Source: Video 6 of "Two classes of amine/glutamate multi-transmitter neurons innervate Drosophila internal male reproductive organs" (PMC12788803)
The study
The authors map which neurons reach the seminal vesicles, accessory glands and ejaculatory duct, which transmitters and receptors are present there, and what silencing these neurons does to fertility. They also film calcium in the muscles of these organs.

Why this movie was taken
Earlier work by others had described muscle activity in the ejaculatory duct that does not need nerves, and the authors wanted to look at muscle activity across the whole tract. The flies carry MHC-GCAMP8m, a calcium sensor made only in muscle under the myosin heavy chain promoter (shown in grey, brighter when calcium rises). This movie is of the seminal vesicle; others in the series cover other organs. Single panel, with no labels, clock or scale bar; several tubular parts are in view and the paper does not mark which is which. No stimulus or drug is mentioned. The microscope, frame interval and scale are not given.

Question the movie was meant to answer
Does the seminal vesicle muscle show calcium changes or movement, and if so where and in what pattern over time?

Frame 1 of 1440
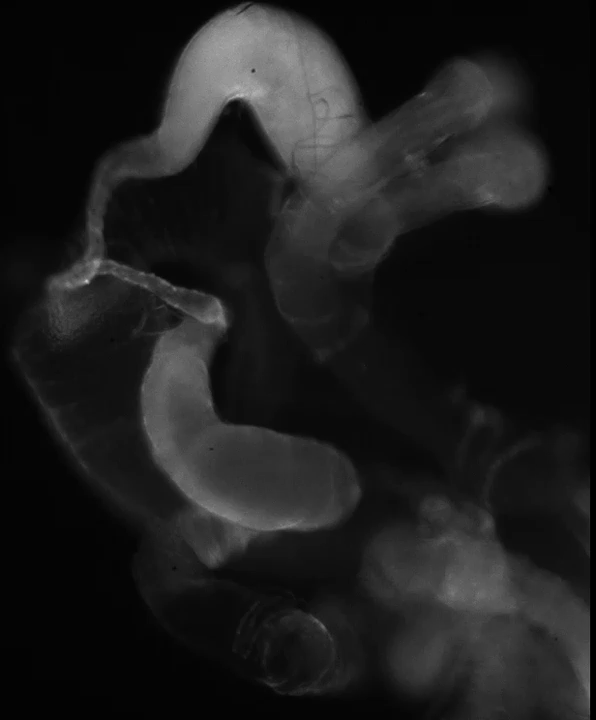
Muscle wraps the organs of the male fly's tract and moves their contents. Sperm leave the coiled testes and are stored in paired seminal vesicles. At mating they pass through narrow outlet ducts into the ejaculatory duct, where they join accessory gland fluid. Squeezing the vesicle wall would push sperm out, while tone in the narrow outlet could hold them back. Neurons reach these organs, but the ejaculatory duct can reportedly contract without them, so the question is whether seminal vesicle muscle also shows calcium rises or movement, and in what pattern.

The parts are unmarked. The two swollen, curved tubes are probably the seminal vesicles, since each narrows into a slender duct and the two ducts meet at a junction. That junction sits on the broad end of a larger, fainter, thin-walled tube that tapers away from it, which is the shape expected of the upper ejaculatory duct, though an accessory gland cannot be excluded. The other faint tubes could be testis or accessory gland.

The muscle sheath already gives GCaMP signal along both swollen tubes and their ducts, strongest in the upper tube and with bright edges and a small bright spot near the junction. These differences could reflect resting calcium, sensor amount, wall thickness or focus. The swollen tubes look full and smooth, with no obvious constricting ring, but one frame cannot separate rest from steady tone.

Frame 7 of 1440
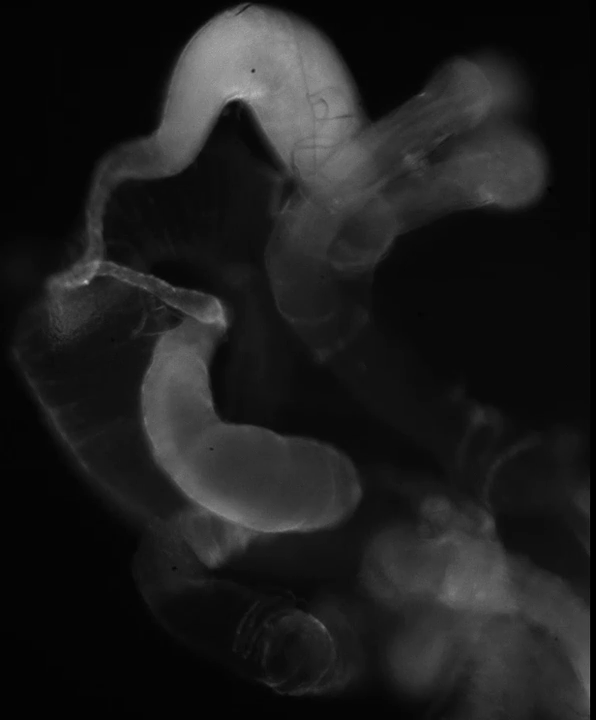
The outlet muscle is finishing a fall in calcium and easing rather than tightening. GCaMP drops by a few per cent to about a tenth at the junction and in both ducts over these first images and then levels off, as expected if an earlier transient had just ended when filming began. The stretch of the lower vesicle's duct next to the junction becomes very slightly wider, not thinner, while the duct shifts a little sideways. A small slow relaxation would do this, although a pull from the attached junction or a slight change of focus could look similar.

The lower vesicle, meanwhile, begins a local contraction of its own. Its inner wall becomes faintly scalloped, with a shallow indentation part of the way toward the rounded end, where the outline was smooth before. This is probably a narrow band of the sheath shortening, too small to show that sperm are moving.

No clear GCaMP rise accompanies the indentation, and the bright spot by the junction was already there, so for the vesicle the movement is better supported than any calcium change so far. Its source, nerve or muscle, remains open.

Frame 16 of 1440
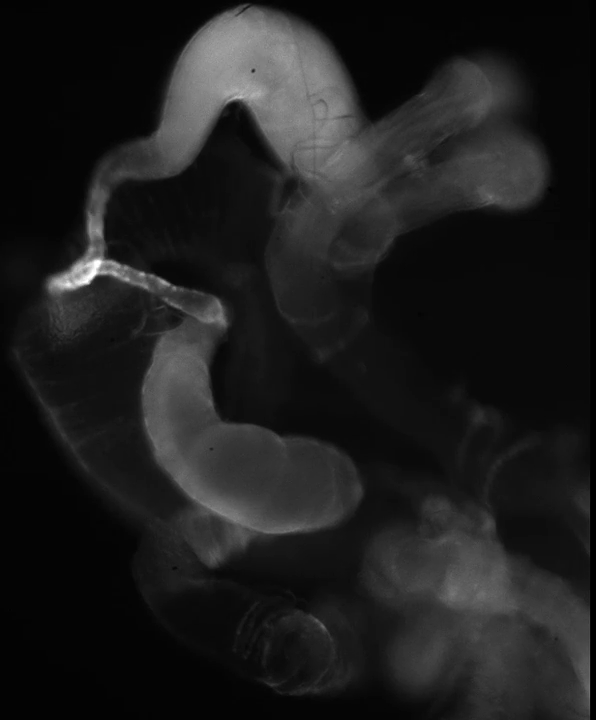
The muscle around the junction and both outlet ducts has just undergone a strong, sudden calcium rise, the first full one in this movie. GCaMP stays near its resting level until just before this frame, then jumps within one distinct image. The signal is strongest at the shared junction and fades along each duct toward its vesicle. The vesicle walls do not brighten with it, so this is a regional event rather than a change in illumination.

The junction is already almost at its peak, while the middle of each duct has made only about half of its rise and the ends next to the vesicles have hardly begun. That gradient points to excitation spreading from the junction along both ducts through coupled muscle cells, although a nerve input reaching the ducts slightly later, or slower calcium kinetics in the duct muscle, could give the same picture. Calcium probably enters through membrane channels and is amplified by internal stores.

The ducts have not yet clearly narrowed, as expected if force follows calcium with a delay. The lower vesicle's shallow indentation has deepened a little without a matching strong calcium signal, so it appears to be a separate event.

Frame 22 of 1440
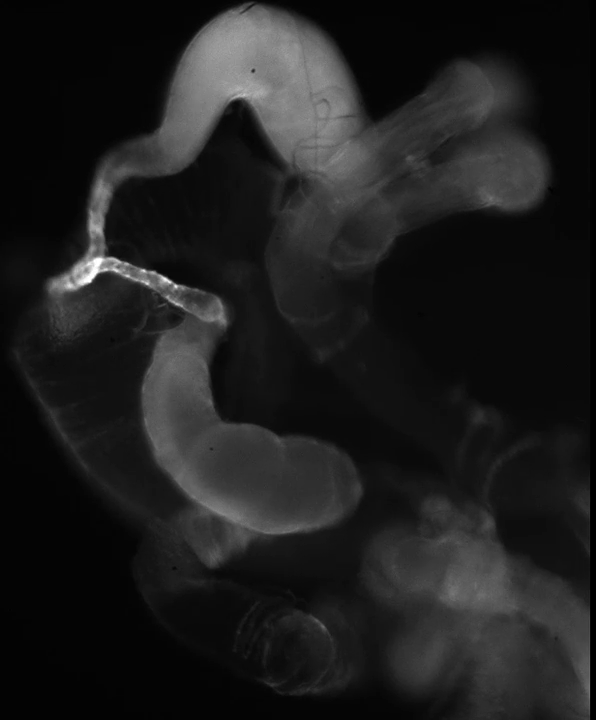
The calcium rise has reached further along both outlet ducts while it begins to ease at the junction, so the excited zone appears to have moved from the junction toward the vesicles. GCaMP first peaks along the middle of both ducts, then settles as the junction dims. This order favours spread between coupled muscle cells, although a nerve input reaching the ducts slightly later could produce it too.

The lower vesicle's duct responds mechanically: it bows sideways, and the stretch near the junction narrows by roughly 5% just after its calcium peaks. Circular muscle is probably shortening there, though weakly, and brightness spilling across the duct edge makes so small a change uncertain. The end next to the vesicle stays wide and brightens only slightly. Bright patches along the wall suggest that individual fibres differ in calcium or sensor level.

Both vesicle bodies stay full, without a matching calcium rise. Activity travelling toward them would more plausibly tighten the outlet than expel sperm, but no sperm movement is visible.

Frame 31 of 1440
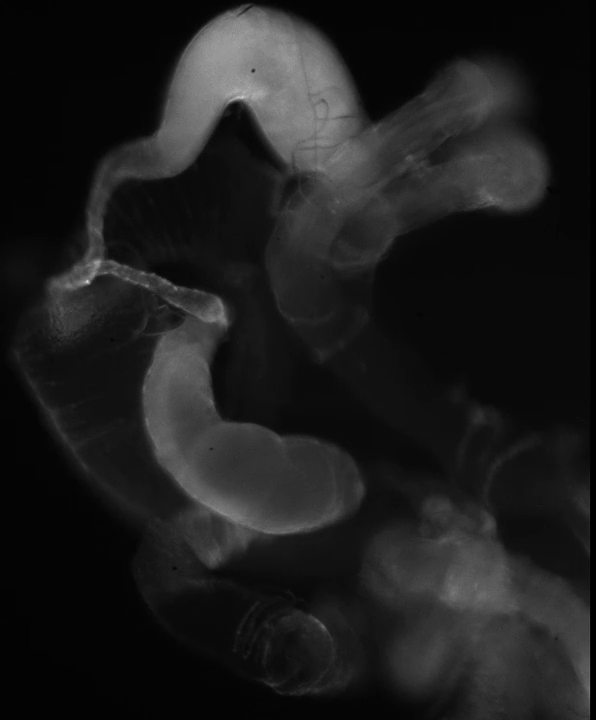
The outlet muscle is now clearing its calcium, so the event was a transient rather than a sustained contraction signal. GCaMP falls at the junction and along both ducts together, steeply at first and then more slowly, and all three have given back about 90% of their rise. The muscle is probably pumping calcium back into its internal stores and out across the membrane, and the small bright spot beside the junction stands out again as the surrounding signal drops.

The vesicle bodies show no delayed calcium rise, so the excitation appears to have died out in the ducts. Coupling may weaken where duct meets vesicle, or any nerve input may have been confined to the outlet. The lower vesicle keeps its shallow inner-wall indentation throughout, which again sets its movement apart from the duct event.

The lower vesicle's duct swings partly back toward its starting position but stays slightly narrowed near the junction. Because that narrowing outlasts most of the calcium signal, slow relaxation of the muscle is the likely reason, whereas the wide end next to the vesicle is simply resting anatomy.

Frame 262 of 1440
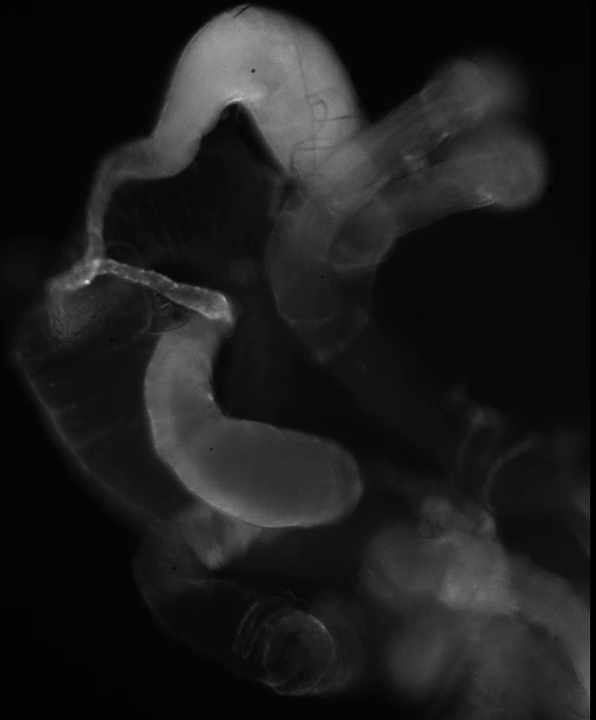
The outlet muscle is firing repeatedly, with eight more transients since the first, one about every 28 frames. In the latest cycle GCaMP rises first at the junction, then rapidly along both ducts. It reaches the wide end of the lower vesicle's duct last, as the junction begins to dim. That end joins in strongly in only some cycles, three of these eight, so conduction to it is unreliable. The order again favours spread from a pacemaker-like site near the junction through coupled muscle, though rhythmic nerve input remains possible.

The vesicle walls have been very active too. The lower vesicle has lit narrow GCaMP bands one after another: on the outer wall of its body, then at two or three neighbouring sites in the outlet-side half, then as paired spots on opposite walls at the bend, and later as a complete arc across the outlet-side part. Paired edge spots and full arcs are what a thin ring of circular muscle looks like. The mid-body indentation has meanwhile smoothed out.

The upper vesicle has lit two bands near its neck. The later one ends in a bright spot at a notch and fades while the notch persists, as expected if a few circular fibres contract and relax slowly, although a fold could brighten the edge. Vesicle contractions therefore seem local, shifting and timed separately from the duct rhythm.

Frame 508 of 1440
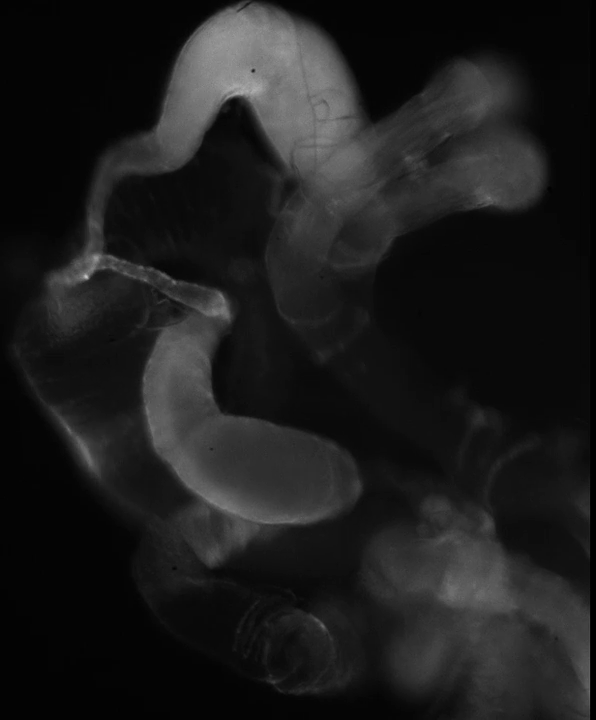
The outlet muscle keeps its repeating calcium cycle with the same spatial pattern and the same spacing, which suggests a stable excitation source near the junction. In the latest cycle GCaMP first rises at the junction and the base of the upper vesicle's duct, fills both ducts rapidly, then falls more slowly. The front climbs the upper duct but nearly dies where it widens toward the vesicle, consistent with weaker coupling there or a limit to any nerve input. Neither duct narrows by more than a few per cent around the calcium peak, so the contraction is weak or nearly isometric.

The vesicles have been quieter. The lower one lit a ring near its rounded end and the upper one a bright arc across its body beyond the bend. The upper vesicle's neck notch has smoothed out, which supports a reversible contraction rather than a fixed fold.

A third muscle is active: the wall of the large faint tube that starts at the junction. Its GCaMP band travels along the tube away from the junction. One such wave has run the tube's visible length in about 25 to 30 frames and a second is under way now, while the ducts are dimming. A wave moving along a tapering tube fits peristalsis of the ejaculatory duct better than a local twitch of an accessory gland, though the tube is unlabelled. The junction and ducts are tugged as each wave runs, so part of their movement is passive.

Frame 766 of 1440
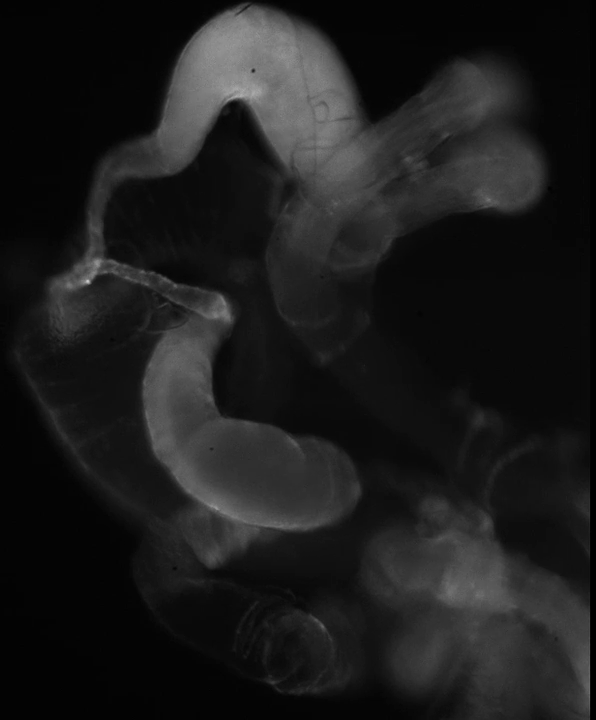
The lower vesicle's wall has produced its own calcium events, followed by a local constriction. After a long quiet spell it lit one ring right beside its duct, then, later, two small GCaMP spots on opposite sides of the vesicle body, as expected if a narrow ring of circular muscle is active and seen edge-on. These spots appear abruptly and fade as a shallow notch forms in the inner wall, slightly closer to the rounded end away from the outlet. The notch remains after the spots have dimmed, probably because force outlasts calcium, although the offset means a neighbouring ring may be contracting or displaced contents may be reshaping the wall. Such a ring could knead stored sperm, but no sperm transport is visible.

The outlet rhythm persists: GCaMP jumps in the junction and both ducts almost together, then declines more slowly. This latest rise is too fast to show by eye where it started, but the wide end of the lower duct again joined in only two of the cycles since my last note.

The large faint tube completed the wave that was under way and has run another since, again travelling away from the junction, and its wall has returned to low signal. That wave brings a tug on the junction and ducts, and it began between two duct transients, so the tube and the ducts are not obviously driven together.

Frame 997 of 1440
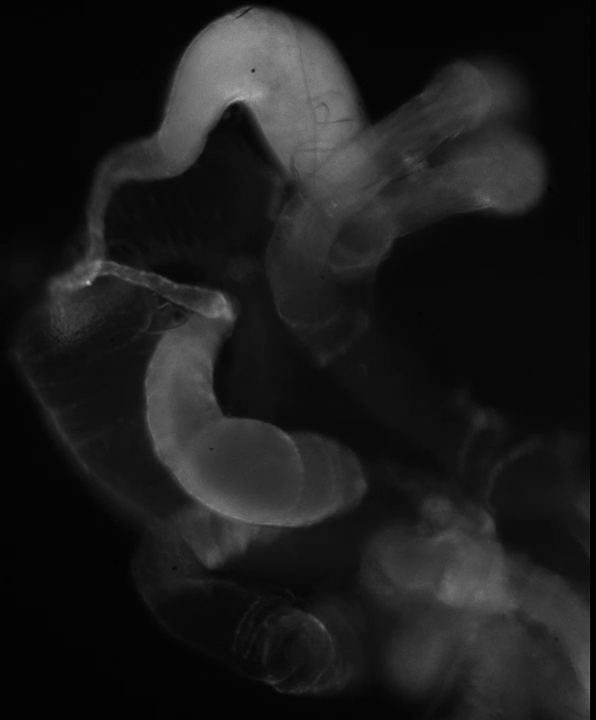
The lower vesicle now contracts at two separate sites in turn. Around the latest two duct transients a thin GCaMP arc crosses the vesicle in its outlet-side part, with a pinched wall beneath it. As the arc fades, that part smooths out. A second line then appears nearer the rounded end and becomes a full arc with a notch at the inner bend. This strengthens the ring interpretation from my last note, because the notch is back near the same site, although a fold between the bulging body and the rounded end could contribute to the arc. Alternating rings would probably knead stored sperm back and forth, but sperm are not visible.

These are the latest of a busy run. Earlier in this stretch the lower vesicle lit rings near its rounded end and at the outer wall of its bend, and the upper vesicle lit two at nearly the same time, one across the crest of its arch and one at its neck. The upper vesicle has since been quiet.

The ducts keep their rhythm, with the gaps between transients starting to lengthen: junction and ducts rise abruptly and decay more slowly, while the wide end of the lower duct barely responds. The second vesicle ring forms while the ducts are clearing calcium, which suggests vesicle and outlet are excited separately. The large faint tube has run one more wave away from the junction.

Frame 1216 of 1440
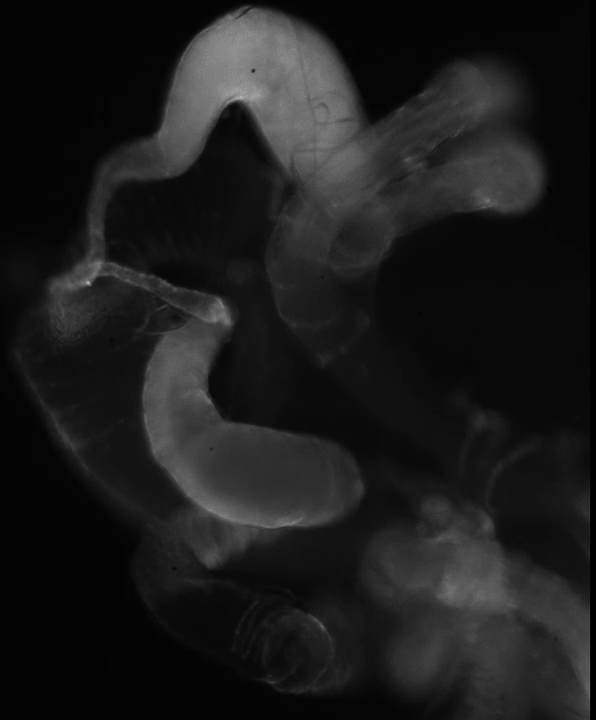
The lower vesicle has released the ring near its rounded end and since activated two others, so its contractions continue to change site. The deep arc and notch are gone and the body is smooth and elongated there, which confirms that the constriction was reversible rather than a fixed fold. A bright ring then crossed the outlet-side part and faded, followed by a short GCaMP band at the bend, brightest at the inner wall, which is present before the duct transient, stays through its peak and then fades slowly. This is probably a few circular fibres with prolonged calcium, although wall bunching at the bend could add signal. Because the band neither follows nor resets with the duct rise, separate excitation again seems likely.

The upper vesicle has also lit two rings in this stretch, one above its neck and a very bright one at the crest of its arch.

The outlet rhythm persists but is slowing, with 33 to 42 frames between transients instead of about 28. The junction and upper duct are already bright when the middle of the lower duct is still rising, favouring spread from the junction, before all decay.

The large tube beside the junction has run another wave away from it. Beyond the vesicles, another faint tube becomes more wrinkled late in the cycle, with only small bright specks on the wrinkles, perhaps from shortening or passive pull.

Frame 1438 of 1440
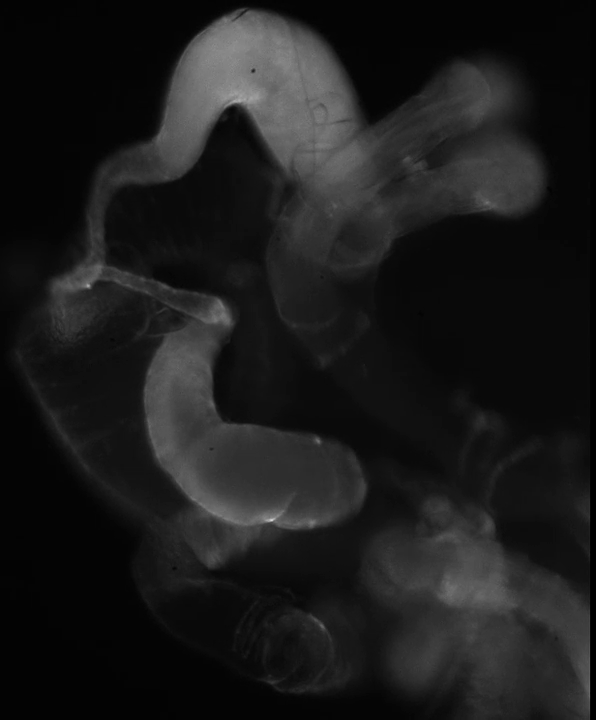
The outlet muscle has fallen silent: no calcium transient has crossed the junction or ducts since shortly before my last note, a gap several times the usual interval. The last transients were still large, so firing stopped rather than faded. Both ducts now lie a few per cent wider than between the earlier transients, as expected if rhythmic tone has been lost.

The vesicles carry on without it. The lower one has relaxed the band at its inner bend, pinched its body deeply enough to round off the outlet-side half, and then released that too. While the pinch was fading, a ring beside its duct and a ring at the upper vesicle's neck lit at nearly the same moment, and paired spots followed at the bend. It now contracts near its rounded end at two neighbouring sites in quick succession. A curved GCaMP line abruptly appears on the outer wall, brightest at the edge and reaching only partway across, so either part of a ring is active or the rest lies out of focus. As it dims slightly, paired spots appear on opposite walls just beyond it, like a second ring seen edge-on, and the outer wall becomes notched with a small bulge toward the rounded end.

Calcium thus appears before the clearest of these last indentations, as expected for active contraction, although folding could brighten the line. Two sites are too few to establish a travelling wave, and any movement of sperm remains unseen.

The large tube beside the junction ran one more wave after the ducts stopped, so it does not need their rhythm either.

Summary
Muscle in this tract ran three patterns at once. The probable seminal vesicles' narrow outlet ducts and shared junction fired regular calcium transients. GCaMP rose first at the junction, spread along both ducts, then decayed more slowly (frames 16-31). Forty transients occurred, one every 28 frames or so until roughly frame 870. Intervals then lengthened to 33-42 frames, and firing stopped after frame 1192. Each transient bowed the lower vesicle's duct and narrowed it by only about 5%.

The vesicle walls instead made local, narrow GCaMP bands and rings at shifting sites, at least twenty in the lower vesicle and eight in the upper one, with lulls around frames 340-570 and 600-715 in the lower one. Many came with notches that later smoothed out. Rings like these probably knead stored sperm, while duct activity may set outlet tone.

The large faint tube that starts at the junction, most likely the ejaculatory duct, ran six calcium waves, each travelling away from the junction. No sperm movement was visible.

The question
Yes. If the swollen tubes are seminal vesicles, their muscle shows both calcium changes and movement. In the vesicle bodies these are local, irregular bands and reversible notches, in the lower vesicle (for example frames 76, 150, 721, 937, 1117, 1267) and also in the upper one (64, 223, 406, 844-856, 1037-1074, 1297). Their onsets show no preferred phase of the duct cycle. The strong rhythm belongs to the outlet ducts and junction, until frame 1192. The movie answers whether, where and in what order, but the organs are unlabelled, folding can brighten walls, and without a time scale rates in seconds are unknown. It cannot show whether nerves are needed or whether sperm move.

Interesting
1. The duct rhythm slows, then stops while its transients are still large, and the ducts then rest slightly wider. A pacemaker may be running down, losing nerve input or suffering from dissection or light exposure. The stop is clear; its cause is not. Longer filming at lower light, with nerves cut or blocked by tetrodotoxin, would help separate these.

2. The vesicles keep contracting after the ducts fall silent, their rings are not timed to the duct cycle, and the duct wave nearly dies before the vesicles. It reaches the wide end of the lower duct strongly in only six of forty cycles (166, 193, 247, 463, 577, 661). Separate excitation is therefore likely (fairly confident), perhaps through weak coupling at the border. Blocking gap junctions or knocking down innexins in muscle, and staining for innexins and nerve endings there, would test this.

3. The junction and neighbouring tissue shift abruptly six times (near frames 288, 510, 602, 882, 1110 and 1225), and each shift coincides with a calcium wave along the large tube. Contraction of that tube pulling on the junction is therefore the likely cause, rather than stage or fluid movement. The waves begin at varying delays after a duct transient, and the last one runs after the ducts have stopped, so the tube seems to have its own trigger. They are first seen partway along its wall, so where they start is unresolved. Wider-field imaging with the tube in focus, and gentle stretch during calcium imaging, would test the starting site and any effect on the duct rhythm.

